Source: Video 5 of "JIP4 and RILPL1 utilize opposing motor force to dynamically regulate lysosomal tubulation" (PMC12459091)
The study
The authors damage lysosomes with LLOME in cultured cells expressing the kinase LRRK2, and study the tubules and vesicles that form from these lysosomes (a process they call LYTL) and the motor adaptors and microtubules involved.

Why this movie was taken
To compare cells with and without a drug that depolymerises microtubules. Live U2OS cells express 3xflag-LRRK2 (not visible), HaloTag-JIP4 (motor adaptor that marks LYTL tubules and sorted material) and EMTB-mNeonGreen (microtubules). All had LLOME (2 h), with DMSO (control) or nocodazole (10 µM, 30 min). Spinning-disk confocal stacks every 3 s for 4 min per cell. The file opens on a whole-cell filament network in a red-yellow colour scale, probably EMTB, and ends on a grey close-up, probably JIP4, with a clock at 241 s; the views seem to follow one another, but the order of treatments is not certain. Filled white arrowheads: LYTL tubules; outlined arrowheads: sorted material. The caption gives a 2 µm scale bar; the whole-cell bar is probably larger.

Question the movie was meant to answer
Does nocodazole change the microtubule network and the behaviour of JIP4-labelled tubules and sorted material, and if so how?

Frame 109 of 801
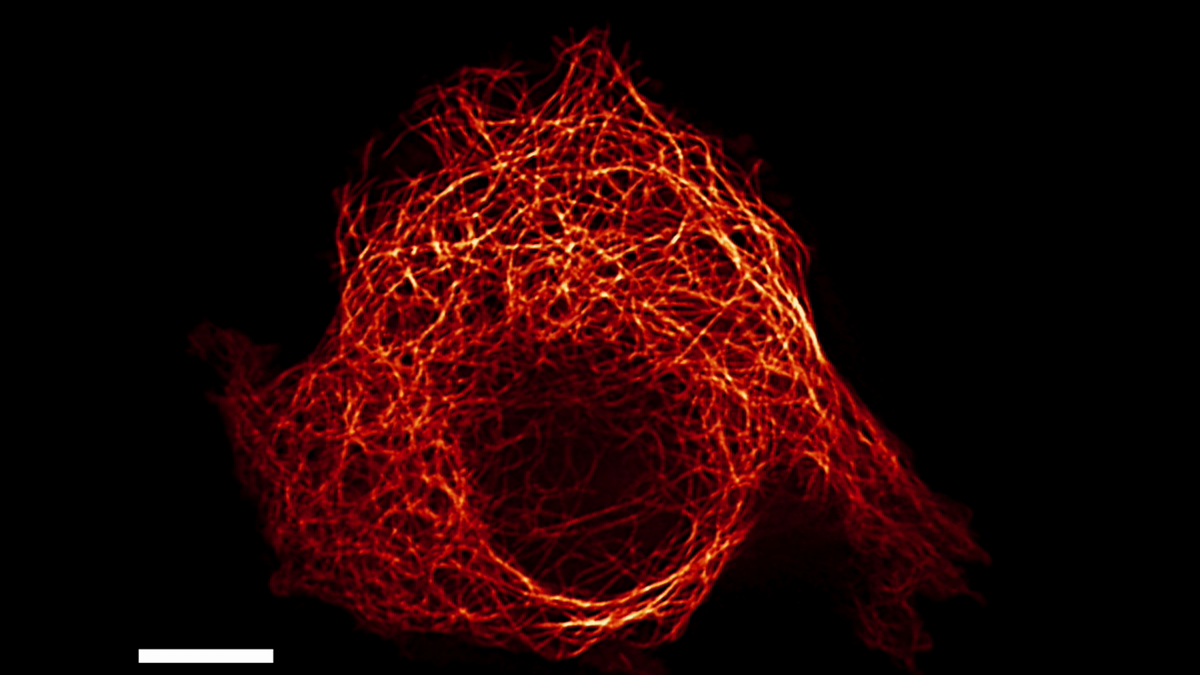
This U2OS cell, introduced by the authors' label as the DMSO control, has an intact microtubule network, the track system on which damaged lysosomes are thought to sort their membrane. EMTB, the microtubule-binding domain of ensconsin, labels long, continuous filaments that reach the cell margins, bundle along the edges and curve around the nucleus, where only sparse, fainter filaments pass above or below. Filaments crowd and cross most densely beside the nucleus, probably near the centrosome, although no clear aster stands out.

LLOME is converted inside lysosomes into membrane-damaging polymers. In earlier work, LRRK2 recruited to such lysosomes phosphorylates Rab GTPases, which bring in JIP4; tubules then form and release membrane from the lysosome (reviewed in PMC10848721). JIP4 can bind both kinesin-1 and dynein–dynactin (PMC6831827), so motors pulling along microtubules could supply the force for extension and the transport afterwards.

Nocodazole will test this by binding tubulin and blocking polymerisation, so that dynamic microtubules shrink without regrowing. The control also shows that two hours of LLOME need not dismantle the tracks. Lysosomes and JIP4 are not visible here, so tubulation cannot yet be judged.

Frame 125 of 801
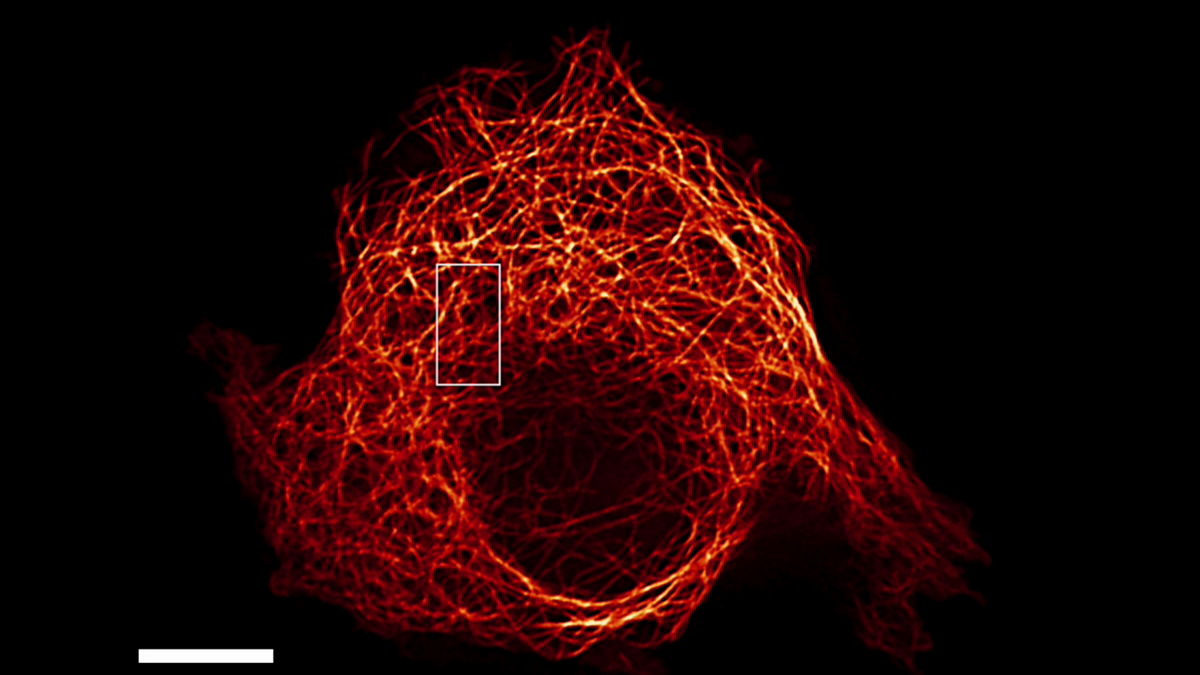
The microtubule network does not visibly change: individual filaments keep the same bends and crossings, both around the nucleus and out to the margins. Dynamic microtubules in living cells usually grow or shrink by micrometres within tens of seconds, and the match here is exact, so this is one held image. It therefore says nothing about how stable the tracks are.

The authors have now outlined a small area of cytoplasm just outside the nucleus, probably the site of the coming JIP4 close-up. Microtubules fill it and cross, but most share one oblique direction, with a brighter bundle running that way along one side. Lysosomes often gather near the nucleus in cultured cells, and LLOME-damaged lysosomes in this area would have tracks within reach. A tubule pulled by JIP4-linked motors could then extend along the prevailing direction, and released material could switch tracks where other filaments cross. That remains a prediction, since neither JIP4 nor lysosomes are visible yet.

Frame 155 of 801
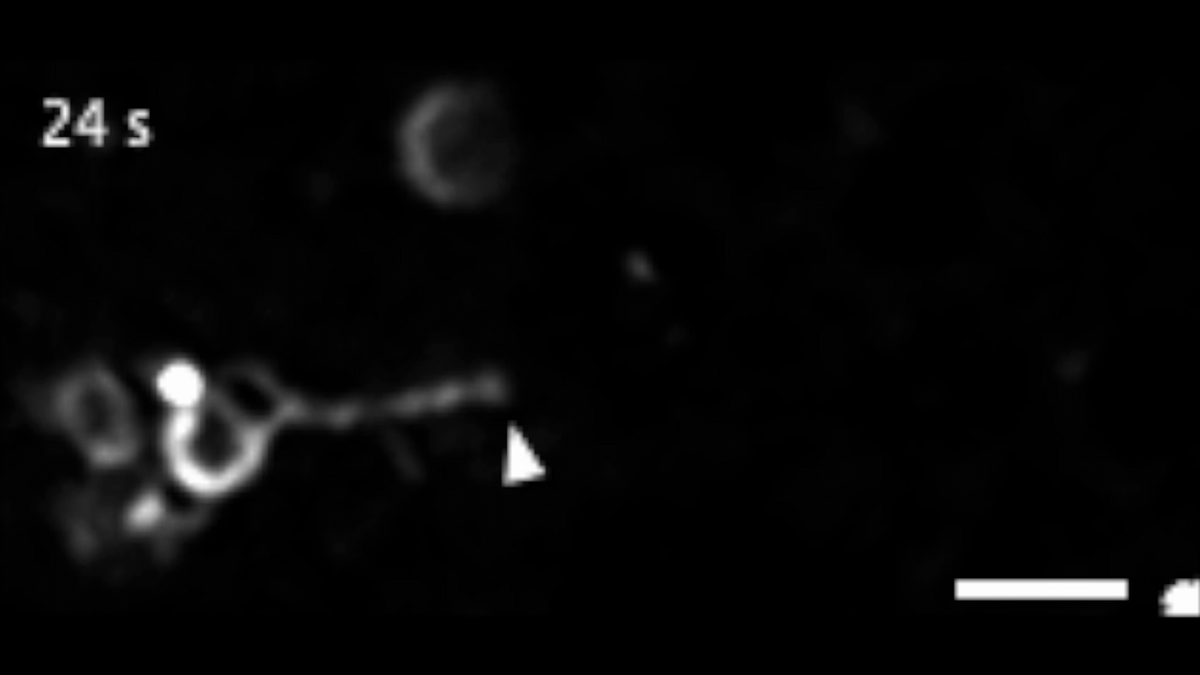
A damaged lysosome in this cell has a tubule drawn out of its membrane, so LYTL is under way after two hours of LLOME. JIP4 outlines lysosomes about 1 µm across, but unevenly. One clustered lysosome is strongly coated, with an intense spot at its rim, while a separate one carries only faint JIP4. This probably reflects different amounts of local LRRK2 activity and phosphorylated Rabs.

From this cluster a JIP4-positive tubule reaches about 2.5 µm, ending in a slightly thickened tip that the authors mark as LYTL. Its narrow, nearly straight course fits membrane pulled along a track by motors bound to JIP4. The beads along it could be patches of JIP4 or early constrictions before scission. Small JIP4 spots lie free in the cytoplasm and may be sorted material, though none is marked or seen detaching.

The tubule is already extended at 24 s, so its growth rate cannot be judged, and microtubules are not shown in this view.

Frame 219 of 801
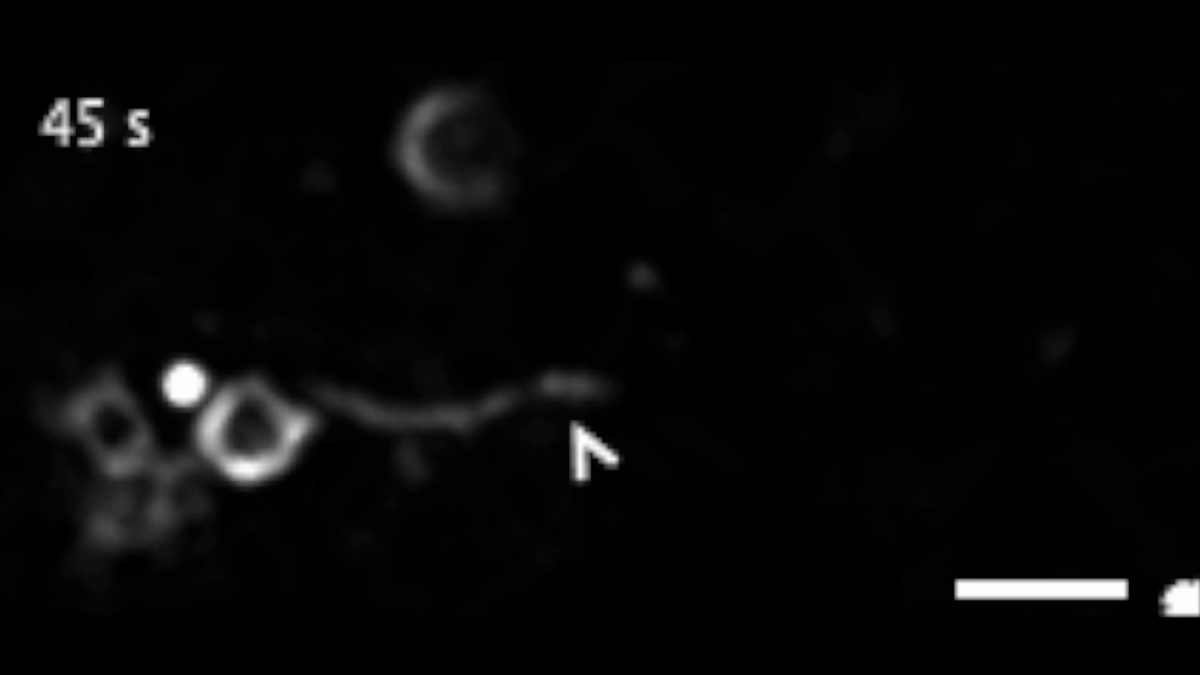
The damaged lysosome has probably shed its tubule by scission, turning an attached extension into free sorted material. The tubule first lengthened, its tip advancing about 0.6 µm between 24 and 30 s (roughly 0.1 µm/s), slow for a freely moving motor cargo and consistent with motors pulling against membrane tension. Extension then slowed, and by 39 s the tubule bent sharply near its tip, perhaps by engaging a crossing microtubule.

The neck is still continuous at 42 s, but at 45 s a gap separates a pointed JIP4-positive stub on the lysosome from a strand about 3.5 µm long, which the authors now mark as sorted material. The break lies near the base, so nearly the whole tubule is released. A fainter gap behind the tip may be a second cut or just sparse JIP4. Pulling could help thin the neck, and earlier work links ER contacts to scission of these tubules, but neither is visible here. The lysosome keeps a closed, JIP4-rich rim, so it survives as a vesicle.

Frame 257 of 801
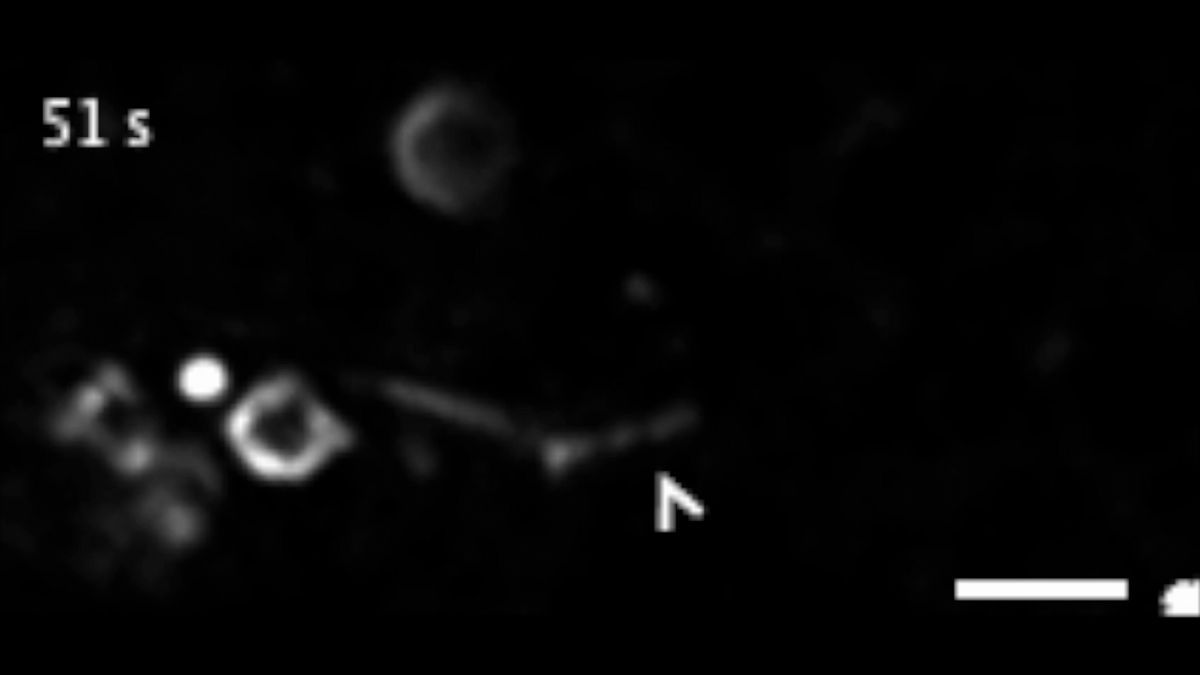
The released tubule is now moving away as sorted material while keeping its tubular form, as expected if motors continue to pull it after scission. Its tip advances about 1 µm in 6 s (roughly 0.16 µm/s), slightly faster than during attached growth but still slow for an unopposed motor cargo. The rear moves less, so the strand stretches to about 4 µm.

The strand has also swung sideways into a shallow V, with a JIP4-rich swelling at the corner and a beaded segment ahead. At 48 s JIP4 drops to about a quarter of its level at one point near the middle, and at 51 s it is still thin just behind the corner. This could be a constriction under tension or a cut in progress, although sparse JIP4 would look the same. Motors clustered at the corner may be pulling along a second microtubule, or the membrane may be snagged at a crossing.

The parent lysosome shifts about 0.3 µm in the same direction, while the separate, weakly coated lysosome barely moves. Its stub remains pointed, so it may be following the same track. The JIP4 signal between stub and strand has fallen to background over more than half a micrometre, which strengthens the case for scission, though a JIP4-free thread cannot be excluded.

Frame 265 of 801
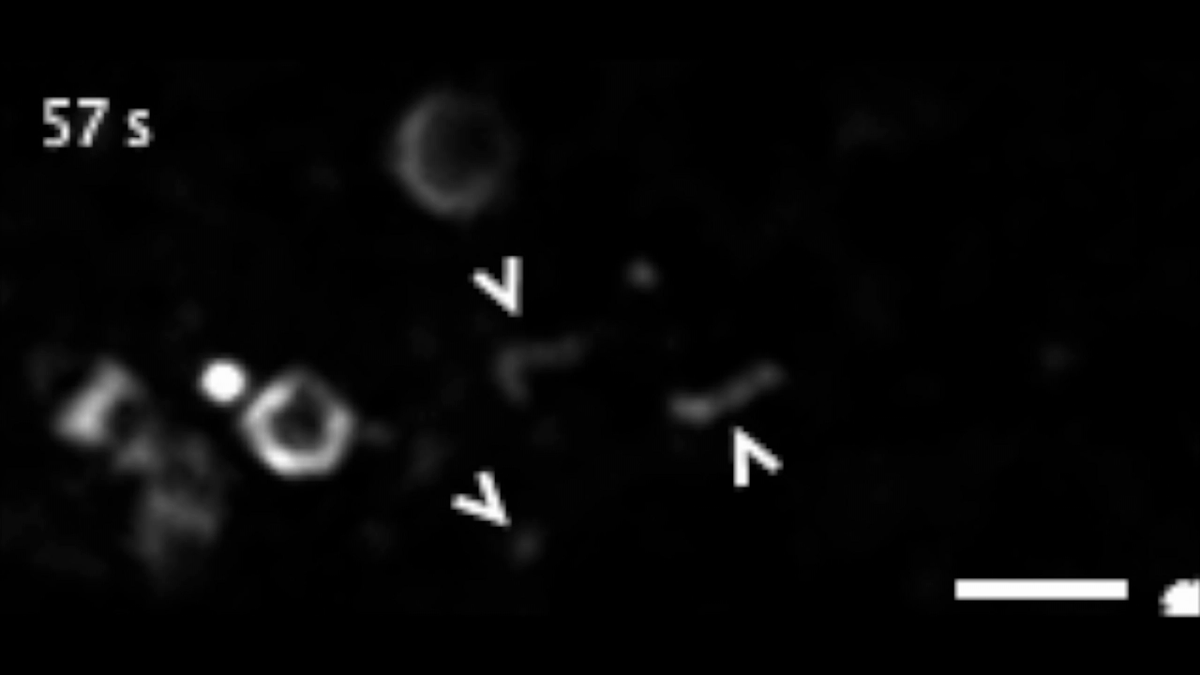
The released tubule is now breaking into smaller carriers, so sorting continues by further scission after it leaves the lysosome. Between 51 and 54 s the strand divides near its corner, where JIP4 had already thinned. The rear fragment, now about 1 µm long, swings to a steep angle, then bends and dims by 57 s. Such rapid reorientation fits release of tension and perhaps capture by a crossing microtubule, though drift out of focus could explain the dimming.

The front fragment is beaded at 54 s, then shortens from about 2 to 1.3 µm while its tip advances roughly 0.9 µm in 3 s (0.3 µm/s). This is faster than before the cut, as expected if motors pull a smaller, less tethered load. A third marked carrier, a faint spot, may be its lost rear bead, but the link is uncertain.

The parent lysosome moves on only about 0.25 µm in these 6 s and its pointed stub blunts, with a faint spot just beyond. The fragments move independently of it, which makes complete separation much more likely.

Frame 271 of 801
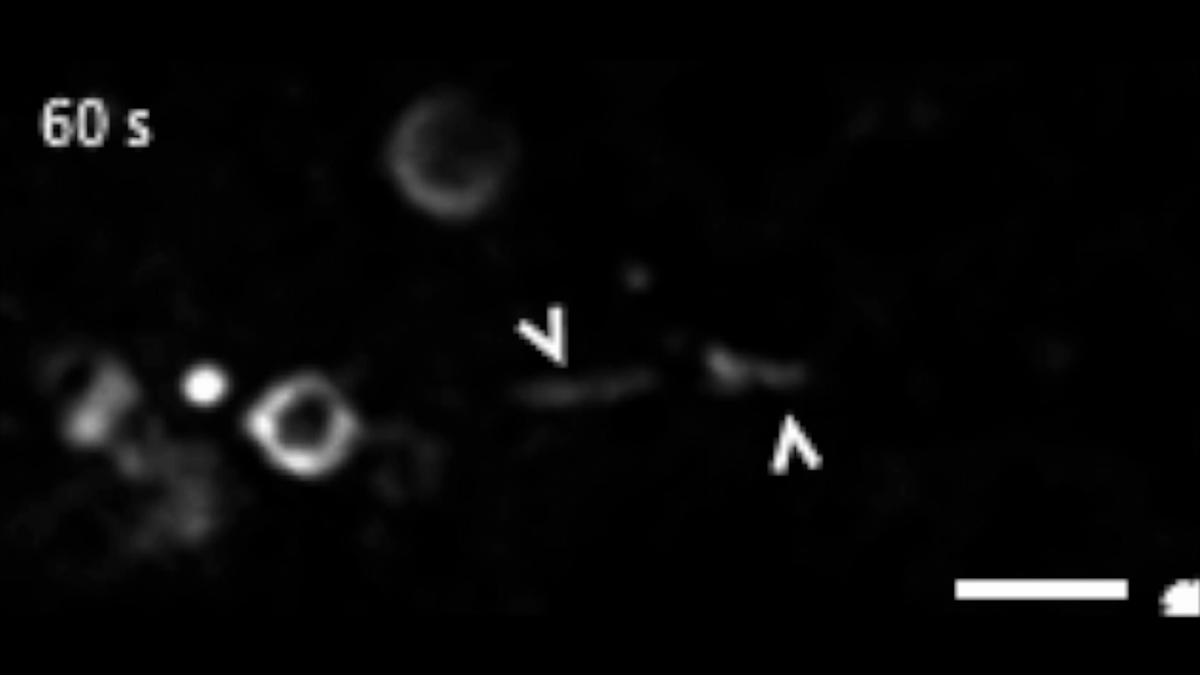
The two released carriers are still being remodelled and moved, now roughly in single file away from the parent lysosome. The rear fragment, folded into a hook at 57 s, has straightened to about 1.7 µm. Its leading end advances roughly 0.8 µm in 3 s (near 0.3 µm/s) while its trailing end hardly moves, so it is probably pulled from the front, with motors drawing out the slack along a track. It remains dim, perhaps from sparse JIP4 or a slightly different focal depth.

The front fragment has slowed: its tip gains only about 0.3 µm, while its JIP4-rich rear swings sideways by about 0.7 µm. That pivot fits a tip held on a microtubule while the rear changes track, but passive rotation is possible. The gap between carriers narrows without visible fusion.

The faint third carrier is no longer visible, so its fate is unknown. Faint, curved JIP4 signal now lies just beyond the parent lysosome, possibly new or leftover membrane, but no marked tubule has regrown.

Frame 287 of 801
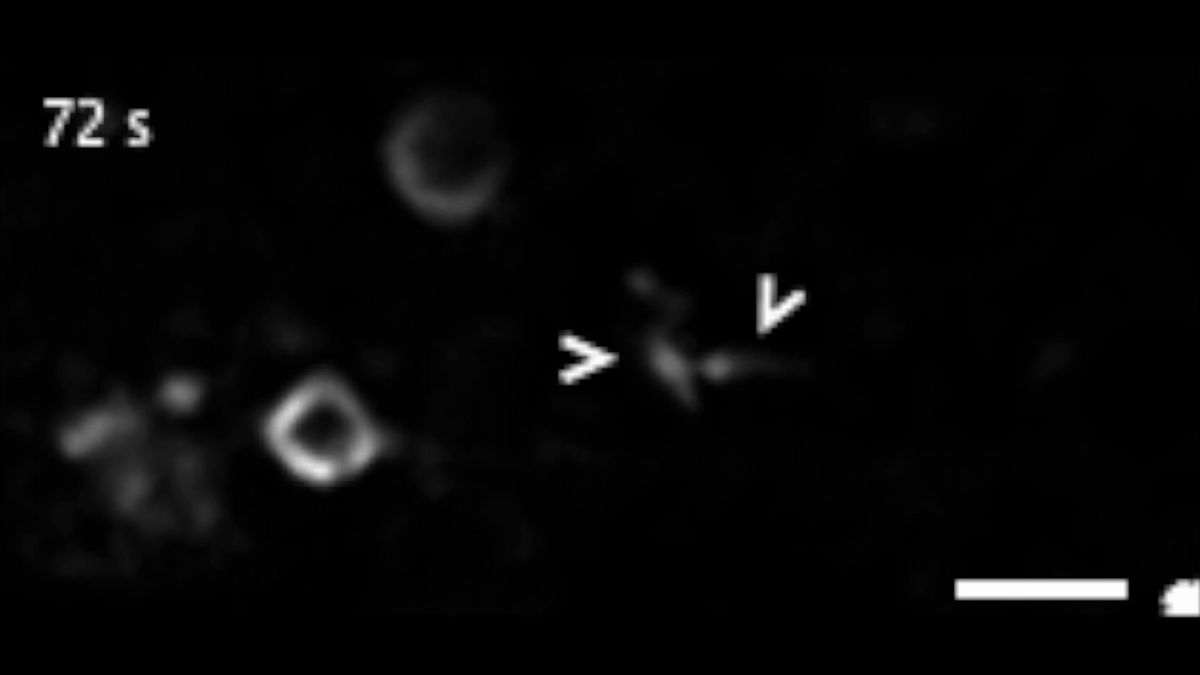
The released carriers have reached a junction where one stalls and the other catches up and turns, probably as motors meet crossing microtubules. The front carrier's tip gains almost nothing over these 12 s. The rear carrier draws in its trailing end by about 0.5 µm by 63 s, then forks at its leading end at 66 s. Between 66 and 69 s its tail advances about 1.1 µm (near 0.4 µm/s) as it shortens and swings into an oblique bar.

The fork fits motors pulling one membrane along two tracks before one wins, although overlap with a neighbouring vesicle is possible. The carriers touch or overlap at 69 s, but two bodies are distinguishable again at 72 s, favouring a collision over stable fusion. The front one is now a bead with a thin, JIP4-poor tail pointing outward.

The parent lysosome regains a short pointed protrusion from 63 s, but it does not lengthen into a new tubule.

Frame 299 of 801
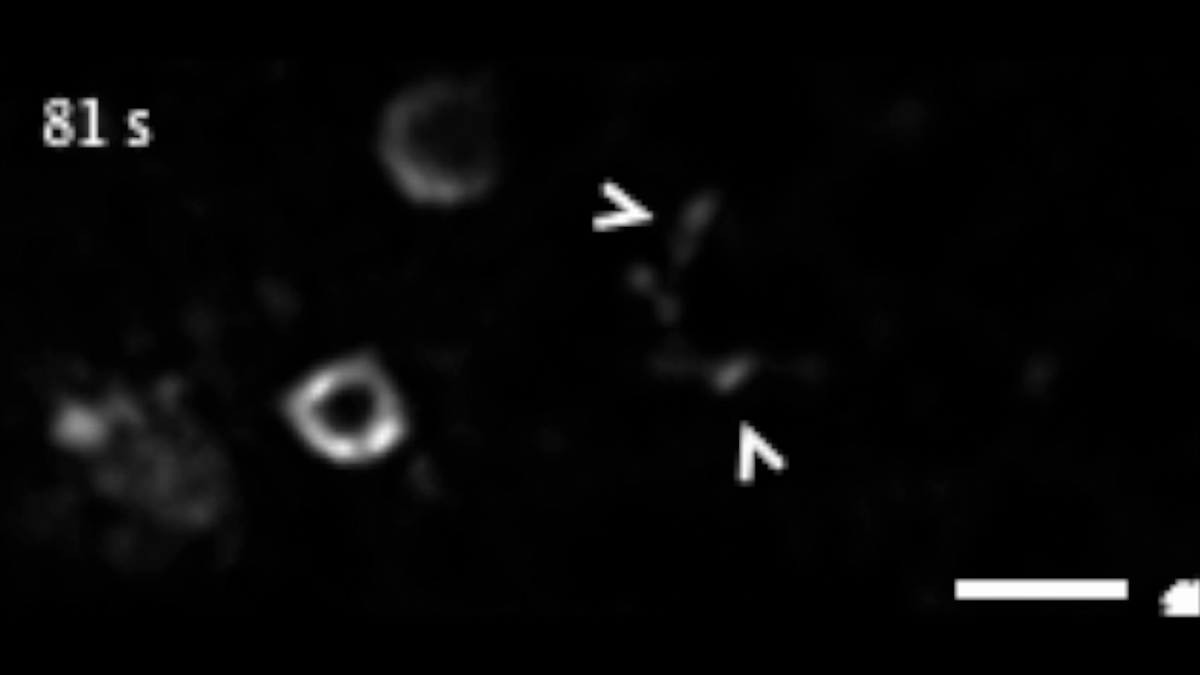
The rear carrier has left the stalled front carrier along a new route, nearly perpendicular to the original outward path, as expected if its motors switched to a crossing microtubule. At 75 s its membrane is branched, with one arm reaching back toward the lysosome; by 78 s it is a curved tubule about 1.4 µm long, its rear still beside the front carrier. By 81 s the bright carrier is only about 0.8 µm long and its rear lies about 1.2 µm farther on. Either the tail recoiled when a snag or membrane contact gave way, or the tubule divided and left part of its tail behind.

Two faint JIP4 spots lie behind the departing carrier. One has sat there, almost unmoving, since before the tubule was released, so overlap with it probably explains some of the earlier branching. The other lies on the tubule's own former path and could be the piece left behind, perhaps still joined by a JIP4-poor thread.

The front carrier pivots but gains little ground, probably tethered or balanced between opposing motors. The parent lysosome moves a further 0.3 µm or so toward the carriers, loses its outward point and grows no new tubule. The intensely JIP4-positive spot beside the cluster has faded out by 75 s, probably by leaving the imaged depth.

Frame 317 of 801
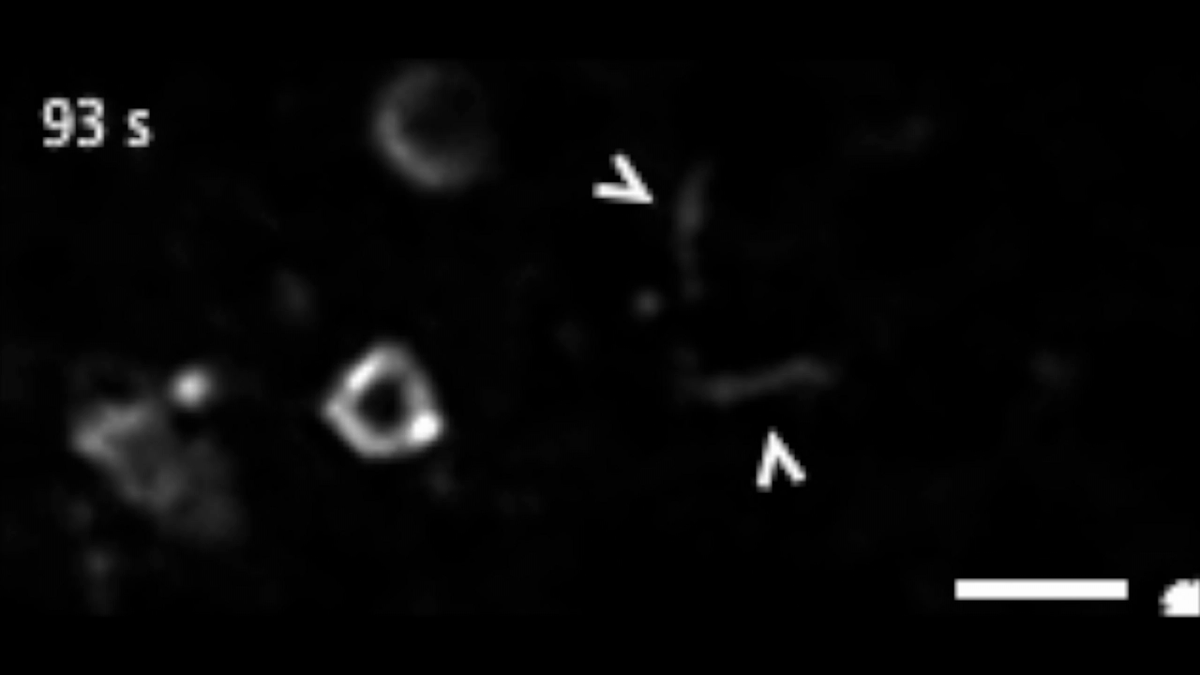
Motors now seem to be stretching the two released carriers more than transporting them. The carrier that turned off advances its tip only about 0.3 µm in 12 s, yet lengthens from roughly 0.9 to 1.5 µm as its tail joins the nearer of the two faint spots; the other spot stays separate. The joining spot may be membrane left behind but still linked by a JIP4-poor thread, or a vesicle that fused or merely overlaps. The stalled carrier spreads its central JIP4-rich bead into a more even strand about 1.7 µm long. Its ends barely move apart, so membrane and JIP4 probably redistributed along existing thin arms, consistent with opposing pulls.

The parent lysosome creeps nearly 0.5 µm toward the carriers, becomes angular and concentrates JIP4 at one corner from 84 s. This could be a motor-attachment point or a future tubule site, but no tubule emerges. Its creep continues a slow outward drift that has carried it nearly 2 µm since 24 s (about 0.03 µm/s), while the weakly coated lysosome has moved only about 0.4 µm; a motor pull on the whole lysosome would explain this.

Beside the cluster, the bright JIP4 spot that had faded out reappears between 84 and 87 s, close to where it was last seen. Return into the imaged depth is therefore more likely than new budding.

